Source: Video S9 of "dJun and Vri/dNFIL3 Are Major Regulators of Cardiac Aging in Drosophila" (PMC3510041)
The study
The authors compare gene expression in young and ageing adult fly hearts, predict regulators, then alter candidate genes only in the adult heart and measure heartbeat in intact flies at several ages.

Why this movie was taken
It is the example of a 45-day-old male with RNAi against vrille, a transcription factor gene (vrille-IR). A heart-specific driver (Hand-GeneSwitch), switched on in adulthood by RU486 in the food, drives both the RNAi and a mitochondria-targeted GFP that labels the heart. The fly is anaesthetised, held by its wings and filmed through the cuticle with a fluorescence stereomicroscope. Single grey panel; bright is GFP. In the analysis, the distance between the GFP maxima on either side of the heart's midline is followed over time. The methods give 32 frames/s and 1000 frames per movie; the caption gives a movie speed of 10 frames/s. The file has 1000 frames. No scale bar or clock.

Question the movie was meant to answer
How does the heart beat (rate, regularity, diameter) in an old fly with vrille knocked down in the heart?

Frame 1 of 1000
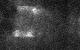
The subject is the adult fly heart, a muscular tube beneath the dorsal cuticle of the abdomen, whose two rows of cardiomyocytes enclose a single lumen. In flies generally, the beat is myogenic: pacemaker activity spreads from cell to cell, calcium release shortens the circumferential myofibrils, and the walls draw inward to push haemolymph along the tube. The lumen then widens and refills through valved ostia. Continuous beating demands ATP, so these cells are packed with mitochondria, where the GFP sits.

The GFP shows that the RU486-induced driver is active in this heart; it does not measure how far vrille has been lowered. Vrille is a bZIP transcription factor best known from the circadian clock, and the experiment asks whether the aged myocardium needs it to keep its rate, rhythm and diameter.

Here the two lateral walls stand well apart, marked by facing clusters of mitochondria-rich muscle, probably because each wall is viewed edge-on through more tissue. The dim span between them is the lumen with its thin upper and lower walls. This wide spacing would suit a relaxed, filled heart, but one frame cannot separate diastole from a permanently dilated tube; the wall excursion over the next frames must decide.

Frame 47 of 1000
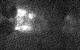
The heart is already beating fast: between frames 1 and 47 the walls close about eleven times, mostly every four frames (3, 7, 11, 19, 23, 27, 31, 43, 47), and the lumen reopens between closures. This settles the open question from frame 1: the old, vrille-RNAi heart is not a fixed, dilated tube. At 47 the walls stand about half as far apart as at frame 1. There are only two or three distinct images per beat, so peaks are missed and a faster beat could be disguised.

The narrower end of the segment closes first. At 3, two frames after full diastole, it has made nearly all its closure and the wider end only about two-thirds; 13 and 35 look alike. The impulse probably arrives at the narrower end. The beat after 35 is longer, with the lumen widening until 39 and closing by 43, so the pacemaker probably pauses or resets.

Mitochondrial GFP brightens across the lumen at each closure, too fast for new protein; contraction probably packs the mitochondria into thicker walls. Without a control, nothing here can yet be credited to vrille loss.

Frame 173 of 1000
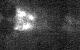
The heart settles into a regular beat, closing about 25 times between frames 47 and 173, once every five frames on average. Observed closures alternate four and six frames apart because each distinct image lasts about two frames, so that alternation need not be biological. If each file frame lasts 1/32 second, this is about six beats per second.

The closures at 57, 71, 105, 115, 151 and 173 are almost equally tight, and the lumen refills to about the same width between them. This aged myocardium therefore contracts and relaxes fully at a high rate, without long diastolic rests. Intermediate widths such as 89 and 110 fit the flanks of these beats, not weak contractions.

The beat is slightly slower than before 47, and the narrower end no longer closes far ahead. At 145, just before a closure, the wider end has instead come inward first. The source or direction of the impulse may therefore have changed. The narrower end still closes to the smaller final width, probably because of regional anatomy or tethering.

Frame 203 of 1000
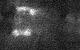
The heart keeps beating fast through this interval, with five or six closures. After the tight closure at frame 173 the lumen reopens fully by 175, draws in around 178, and is wide again at 181. It closes at 183 and draws in again around 187, stays partly closed to 189, fills to its widest at 193, and closes tightly at 195 and again at 199.

The partly open walls near 178 are thus the flank of another beat, not a relaxation cut short by a premature impulse. The complete closures at 195 and 199 show that contractile strength is not fading.

Timing loosens slightly: observed closures come four to eight frames apart, and the opening after 199 is still building at 203, when the lumen is wide. Peaks missed between images explain part of that spread. A pacemaker slowing a little near the end would fit, but a single stretch this short does not establish arrhythmia.

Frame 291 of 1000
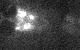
The heart changes its rhythm, then changes it back. After a long opening from frame 203 to 205 it closes every four frames (207, 211, 215, 219). It then holds closed through 221, relaxes slowly to full diastole at 227 and resumes a strict four-frame beat from 229 to 269. By 275 to 291 closures are again about five frames apart. This makes roughly nineteen beats, with full refilling and no lasting contracture.

The faster stretch resembles frames 1 to 40. The narrower end again leads: at 217, 257 and 265 it is largely closed while the wider end is mostly open, and at 229, two frames after diastole, it is far ahead. During both stretches the faint heart region farther along the body is also dimmer and displaced.

A change in where the beat starts would join these features. In intact wild-type flies the peristalsis periodically reverses between forward and backward (PMC5362267), so heartbeat reversal is my preferred reading, with the held closure perhaps part of a handover between pacemakers. Which direction is headward cannot be told.

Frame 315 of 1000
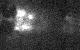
The heart beats steadily at about five frames per cycle, with closures at frames 291, 295, about 300, 305, 311 and 315. The lumen reopens between all of them, for example at 293, 303, 309 and 313, so the open states at 303 and 307 belong to different beats and 311 and 315 are separate systoles rather than one held contraction.

Placed together as phases of one repeating beat, the images give roughly three frames of opening and two of closing. That mild asymmetry would suit rapid activation followed by slower calcium removal and elastic refilling, though calcium is not measured. Filling turns almost directly into the next contraction, as expected at a high rate.

The ends close nearly together again, without the marked lead of the narrower end seen in the four-frame stretch from 229. The slower, more synchronous rhythm of frames 47 to 200 has therefore returned. There is no sign here of a premature or missing beat.

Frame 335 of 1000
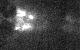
The heart completes four beats between frames 315 and 335, closing near 320 and at 325, 329 and 335. The lumen opens between each pair, at 317, 323, 327 and 333, so the closed states sampled at 325 and 328 belong to two different contractions. The five-frame rhythm continues without acceleration.

The tight closures at 325, 329 and 335 are nearly equal, and 323 and 333 show almost the same full diastole. The myocardium thus reaches repeatable endpoints at both ends of the stroke.

The closure near 320 looks shallow, but images ten frames apart fall on nearly the same phase of the beat, and this one probably straddles its peak. A steady five-frame beat viewed every two frames gives a repeating mixture of tight closures, intermediate shapes and wide states. Apparent alternation in beat strength can arise this way, so I see no evidence for weak beats or unstable pacemaker firing here.

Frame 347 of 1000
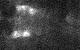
The heart makes two more beats at the established five-frame rhythm. From the closed state at frame 335 the walls are wide by 337 and draw in at 339. They are at intermediate width at 341 and 343, draw in again at 345, and reach their widest at 347. The lumen brightens with mitochondrial GFP at both narrowings, supporting true wall shortening.

Both narrowings stop short of the closure at 335, but this need not mean weak beats. The sequence nearly repeats that from 325 to 337, as expected if a steady beat is viewed every two frames and the images miss some peaks. The intermediate widths at 341 and 343 fit opening and early closing on either side of an unseen maximum.

Full opening at 347 shows that the muscle still relaxes completely, which argues against progressive contracture. The even spacing favours a stable pacemaker here; a small change in timing between individual beats would be hidden by the sparse images.

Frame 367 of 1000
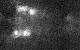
The heart closes four times in twenty frames, near 349, at 355, near 359 and at 365. From the wide state at frame 347 the walls draw in by 349, part again by 353, close tightly at 355 and are wide at 357. They draw in around 359, open to 363, close at 365 and are wide once more at 367. The open states at 354 and 357 therefore belong to separate beats, with no longer relaxed period between them.

The closures at 355 and 365 are almost equally deep and fill the lumen region with mitochondrial GFP. Those near 349 and 359 look shallower, again ten frames apart, which is the pattern expected when a regular five-frame beat is caught off its peak. Variable beat strength is not supported.

Reopening within two frames of the closures at 355 and 365 shows that this old myocardium relaxes quickly. The narrower end again reaches the smaller final width, fitting regional anatomy or tethering.

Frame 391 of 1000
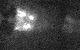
The heart makes about five beats between frames 367 and 391, closing near 369, at 375, near 380, at 385 and at 391. The lumen reopens to nearly full width at 373, 383 and 389, and partly in the images at 371 and 377. The beat remains close to five frames per cycle, so the gradual narrowing and widening suggested by views every fourth frame is made of different beats.

The closures at 375, 385 and 391 have almost the same depth, and successive diastoles nearly match. This myocardium therefore shortens and refills consistently while beating fast.

The closures near 369 and 380 look less deep, as before in images that probably miss the peak. There is no skipped beat and no diastolic pause. At the end of this stretch both parts of the segment still close nearly together, so the pattern of frames 285 to 367 continues, with no return of the strong lead of the narrower end.

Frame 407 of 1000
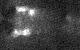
The heart makes three beats between frames 391 and 407. From the closed state at 391 the walls are wide by 393, draw in at 395, and part again through 397 to 399. They close tightly at 401, reopen fully by 403, close again at 405 and are wide at 407. The closed states sampled at 402 and 404 are therefore two systoles with a complete refilling between them, not one held contraction.

The closures at 401 and 405 differ slightly in width and in how fully mitochondrial GFP fills the lumen, probably because the images catch different moments around peak systole. The shallow narrowing at 395 likewise fits a missed peak.

The average remains near five frames per beat, and complete opening at 403 and 407 argues against contracture. The last two closures fall four frames apart, but with one image every two frames this cannot be told from a steady beat.

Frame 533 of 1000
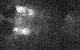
The heart switches rhythm again. The five-frame beat continues to frame 415, loosens into a few shallow, slower movements to 425, then the lumen fills progressively through 427, 429 and 431 to its widest state so far. This diastolic pause lasts about six frames. At 433 the narrower end closes well ahead of the wider one.

From 433 to about 503 beats come roughly every four to five frames. The narrower end is repeatedly far ahead, nearly closed at 465, 469 and 473 while the wider end is mostly open. At 455 to 457 it closes first directly after a filled state, and after the closure held from 449 to 451 it recovers more by 453. It thus leads both contraction and relaxation. Between 457 and 475 closures look shallow, partly because images fall on the flanks of a fast beat. After 505 the ends close nearly together again at five frames per beat.

This third episode begins about 230 frames after the one near 203 and again comes with dimming of the heart region farther along the body. Periodic heartbeat reversal explains this better than random arrhythmia.

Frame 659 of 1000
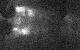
The heart beats with striking regularity: 25 closures from frame 535 to 655 at an average of exactly five frames, with no pause and no extra beat. Images ten frames apart nearly repeat, as a steady pacemaker would produce. If each frame lasts 1/32 second, this is about 6.4 beats per second.

Closures at 539, 549, 599, 609, 629, 649 and 655 all leave the walls at about the same spacing, less than half that in the diastoles at 547, 587, 627 and 653. The old muscle neither tires nor dilates over this stretch. The moderately drawn-in walls at 533, 554 and 659, and the wide states at 596, 617 and 638, are different phases of this fast beat, not weak contractions or a long diastole.

Just before closures, as at 563, 583 and 613, the wider end has already come inward enough to match the narrower end. It therefore probably leads slightly, the opposite of the 433 to 503 episode, which fits an impulse travelling the other way.

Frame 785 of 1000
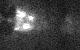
The heart leaves its steady beat for a fourth episode. After frame 665 the lumen fills slowly to a wide state at 671, closes at 673, reopens unevenly at 675, then stays tightly closed at 677 and 679 and recovers only through 681 to 685. This is a slow diastole followed by a held systole, probably as one pacemaker gives way to another.

From 687 to about 741 closures come near every four frames. The narrower end again runs ahead: at 699, directly after an evenly open state at 697, it has closed about half-way while the wider end is still mostly open, as at 703, 715 and 723. It also reopens first at 681. Around 733 to 741 both ends reopen only partly. By 745 to 785 the steadier five-frame beat is back, with full closures at 751, 761, 775 and 785 and ends moving nearly together.

This episode starts about 240 frames after the previous one and the distant heart region dims again. Its repeating, ordered form supports periodic reversal of the beat over sporadic arrhythmia.

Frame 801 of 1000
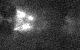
The heart makes three beats, closing around 790 and at 795 and 801 after the closure at frame 785. The lumen is already fully open at 787, so the partly closed shape at 788 to 789 is the start of the next contraction rather than slow relaxation from 785. The lumen is wide again at 793, closes at 795, and is fully open at 799 before the tight closure at 801.

At 789 the wider end has lost more of its opening than the narrower end. If this shape is contraction, the wider end leads slightly, as it appeared to do between 535 and 655. It gives no support to faster calcium removal or recoil at the narrower end.

The average interval remains about five frames, and a closure does occur at 795, so the apparent single 16-frame cycle came from missed beats. The closures at 785 and 801 nearly match, again showing a reproducible systolic endpoint.

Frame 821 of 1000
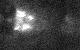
The heart completes four beats at even five-frame spacing, closing near 806 and at 811, near 816 and at 821 after the closure at frame 801. It is fully open at 803, 809 and 819, and broadly open at 813 to 815. The closures at 801, 811 and 821 have almost the same shape and packed mitochondrial GFP, so the old cardiomyocytes reach the same endpoint beat after beat.

The partly closed shape at 804 to 805 follows the full opening at 803, so it belongs to the next contraction. At 815, just before another closure, the wider end has come in to match the narrower one, again suggesting that the wider end leads slightly. The uneven opening I might otherwise read as early relaxation of the narrower end is the other side of the same beat.

Intervals are even within the two-frame limit of the images, with no sign of irregular timing.

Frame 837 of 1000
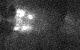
The heart keeps its five-frame rhythm, closing three times after frame 821: near 826, fully at 831, and at 837. It is open at 823, widest at 829 and 835, and open at 833. The open state at 832 to 833 therefore follows a complete closure at 831, and the apparent long cycle from 821 to 837 contains three beats.

The closure at 831 is as tight as that at 821, while the shallower images at 825 and 827 straddle the systole between them. The diastoles at 829 and 835 nearly match. Contraction and refilling remain deep at this rate.

A regular beat starting from 821 predicts closures near 826, 831 and 836, just where they occur. This supports a stable pacemaker and gives no evidence of a lengthened interval. The two parts of the segment also continue to move nearly together, unlike the four-frame episodes.

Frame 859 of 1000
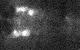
The heart makes four beats in this stretch, drawing in near 841, at 847 and near 851, and closing tightly at 857 after the closure at frame 837. The lumen opens at 839, 845, 849 and 853, is widest at 855, and is open again at 859.

The closure at 857 is as deep as any recent one, so contraction has not weakened. The shallower shapes at 841 and 851 are ten frames apart and fit images that miss the peak of a regular five-frame beat. The narrowing at 852 therefore need not be a weak beat fired before refilling.

At 841 the narrowing follows a full opening at 839, while 843 leads on to the wide state at 845, so the two similar intermediate widths are contraction and relaxation respectively. The steady rhythm and matching stroke again favour a stable pacemaker in this stretch.

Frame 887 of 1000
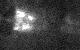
The heart beats six times between frames 859 and 887, closing at 861, 867, 871, near 876, at 881 and at 887. It reopens each time, widely at 863, 869, 873, 879 and 885. The gradual narrowing suggested by views at 868, 873, 878, 882 and 887 is therefore a series of fast beats caught at drifting phases, not one slow systole.

The average interval is a little under five frames. Closing occupies only about two frames, for example from full diastole at 885 to tight systole at 887, where packed mitochondrial GFP fills the lumen region. There is no sign of sluggish activation or shortening, and the full stroke persists.

The shallowest narrowing, near 876, probably straddles a peak. The narrower end again ends at the smaller width, but the two ends move nearly together throughout, so the slower, more synchronous beating pattern continues.

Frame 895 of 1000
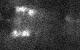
The heart completes one beat and part of the next: from the closure at frame 887 the walls spring most of the way apart by 888, are widest at 891, close tightly at 892 to 893 and are wide again by 895. The two closures match in shape and packed mitochondrial GFP, and the narrower end more than doubles its opening between them.

This single, well-sampled beat shows the five-frame cycle directly. Most of the opening happens within about two frames and the whole closure between 891 and 893, so the old myocardium relaxes and contracts rapidly, arguing against sluggish calcium removal or shortening. If each frame lasts 1/32 second, the cycle is about 0.16 to 0.19 seconds.

The ends open and close nearly together, as they have since about 745, with no marked lead of the narrower end. The diastole is not prolonged: the lumen is closing again almost as soon as it is full.

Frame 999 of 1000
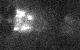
The heart switches its beat a fifth time and ends with full stroke. After closing at frame 897 it fills slowly and stays wide at 901 and 903. At 905 the narrower end has closed about half-way while the wider end is still almost fully open, so the impulse now reaches the narrower end first. From 907 to 925 the ends are badly out of step: the narrower end stays mostly closed while the wider end swings widely, and mean excursions are small. By 929 the whole segment refills.

From 931 to about 971 closures recur every four frames with nearly equal depth; then the beat returns to about five frames, with closures at 975, 981, 985, 995 and 999. The last closure, with GFP packed across the lumen, is about as deep as those of the regular stretch.

This episode starts about 230 frames after the one near 671, and the distant heart region dims again. An ordered recurrence with a reversed lead favours periodic heartbeat reversal, with a brief poorly coordinated handover, though images are too sparse to follow the wave. Any effect of vrille loss cannot be judged from this fly alone.

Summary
The adult fly heart is a tube of cardiomyocytes. In flies generally, a myogenic impulse spreads along it, circumferential myofibrils shorten, and relaxation lets the lumen refill. Here mitochondrial GFP marks the walls and shows that the driver is active, not how far vrille fell.

The heart beats fast from the first frame to the last, closing nearly 200 times. Two rhythms alternate. In the longer one (about 45–200, 285–425, 510–665 and 745–900) the walls close every five frames and the two ends move nearly together, with the wider end probably slightly ahead. In the shorter one (about 1–40, 203–280, 431–505, 671–741 and 903–975) beats come about every four frames and the narrower end leads. Some switches bring a brief pause or a held closure (219–221, 427–431, 677–679, 901–903). Depth and refilling persist to the end, so there is no lasting contracture, dilation or loss of stroke. GFP packs into the lumen region at each closure, probably because contracting walls thicken.

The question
Rate: the mean beat is about 5.1 frames, or 5.0 in the steady stretches and about 4 in the others. If each file frame is 1/32 second, that is about 6.3 beats per second, rising to 8. The repeated images make this calibration unsure, and with only two or three distinct images per beat a still faster beat could be disguised.

Regularity: the heart is very regular within the longer stretches (25 closures from 535 to 655, averaging 5.0 frames). Irregularity is concentrated around the switches. Shallow narrowings such as 350, 396 and 852 are explained by missed peaks.

Diameter: wall spacing falls by about 55% between diastole and systole, more at the narrower end. Absolute diameter is unknown without a scale.

In the paper's other movies, a 45-day fly without the RNAi closes only about 60–70 times in the same number of frames, at irregular intervals and with much longer relaxed rests. A 45-day fly overexpressing vrille closes about 50 times, also with long rests. This fly is thus faster and steadier than either, consistent with vrille slowing the old heart, but single flies cannot prove it.

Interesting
1. The alternation recurs about every 230 frames and the end that leads changes with it. Heartbeat reversal is the likely explanation; intact wild-type flies reverse peristalsis periodically (PMC5362267). Confidence is moderate, because sparse images do not let the wave be followed. Test with calcium imaging at over 100 frames per second along the whole heart.

2. The handover can be disorderly: from 905 to 925 the narrower end stays mostly closed while the wider end keeps opening. Two pacemakers competing for the segment could cause this, as could a shift of the fly or sampling near half the beat period. Confidence is low. Test by recording both ends electrically across many reversals, with and without vrille RNAi.

3. Mitochondrial GFP is concentrated in paired clusters in one segment, with only faint signal farther along the body. This could reflect mitochondria-rich regions, cuticle and focus, or uneven driver induction, which would make the knockdown uneven too. The clustering is clear, its cause is not. Test in dissected hearts by comparing GFP with an independent mitochondrial stain and vrille transcript or protein, cell by cell.

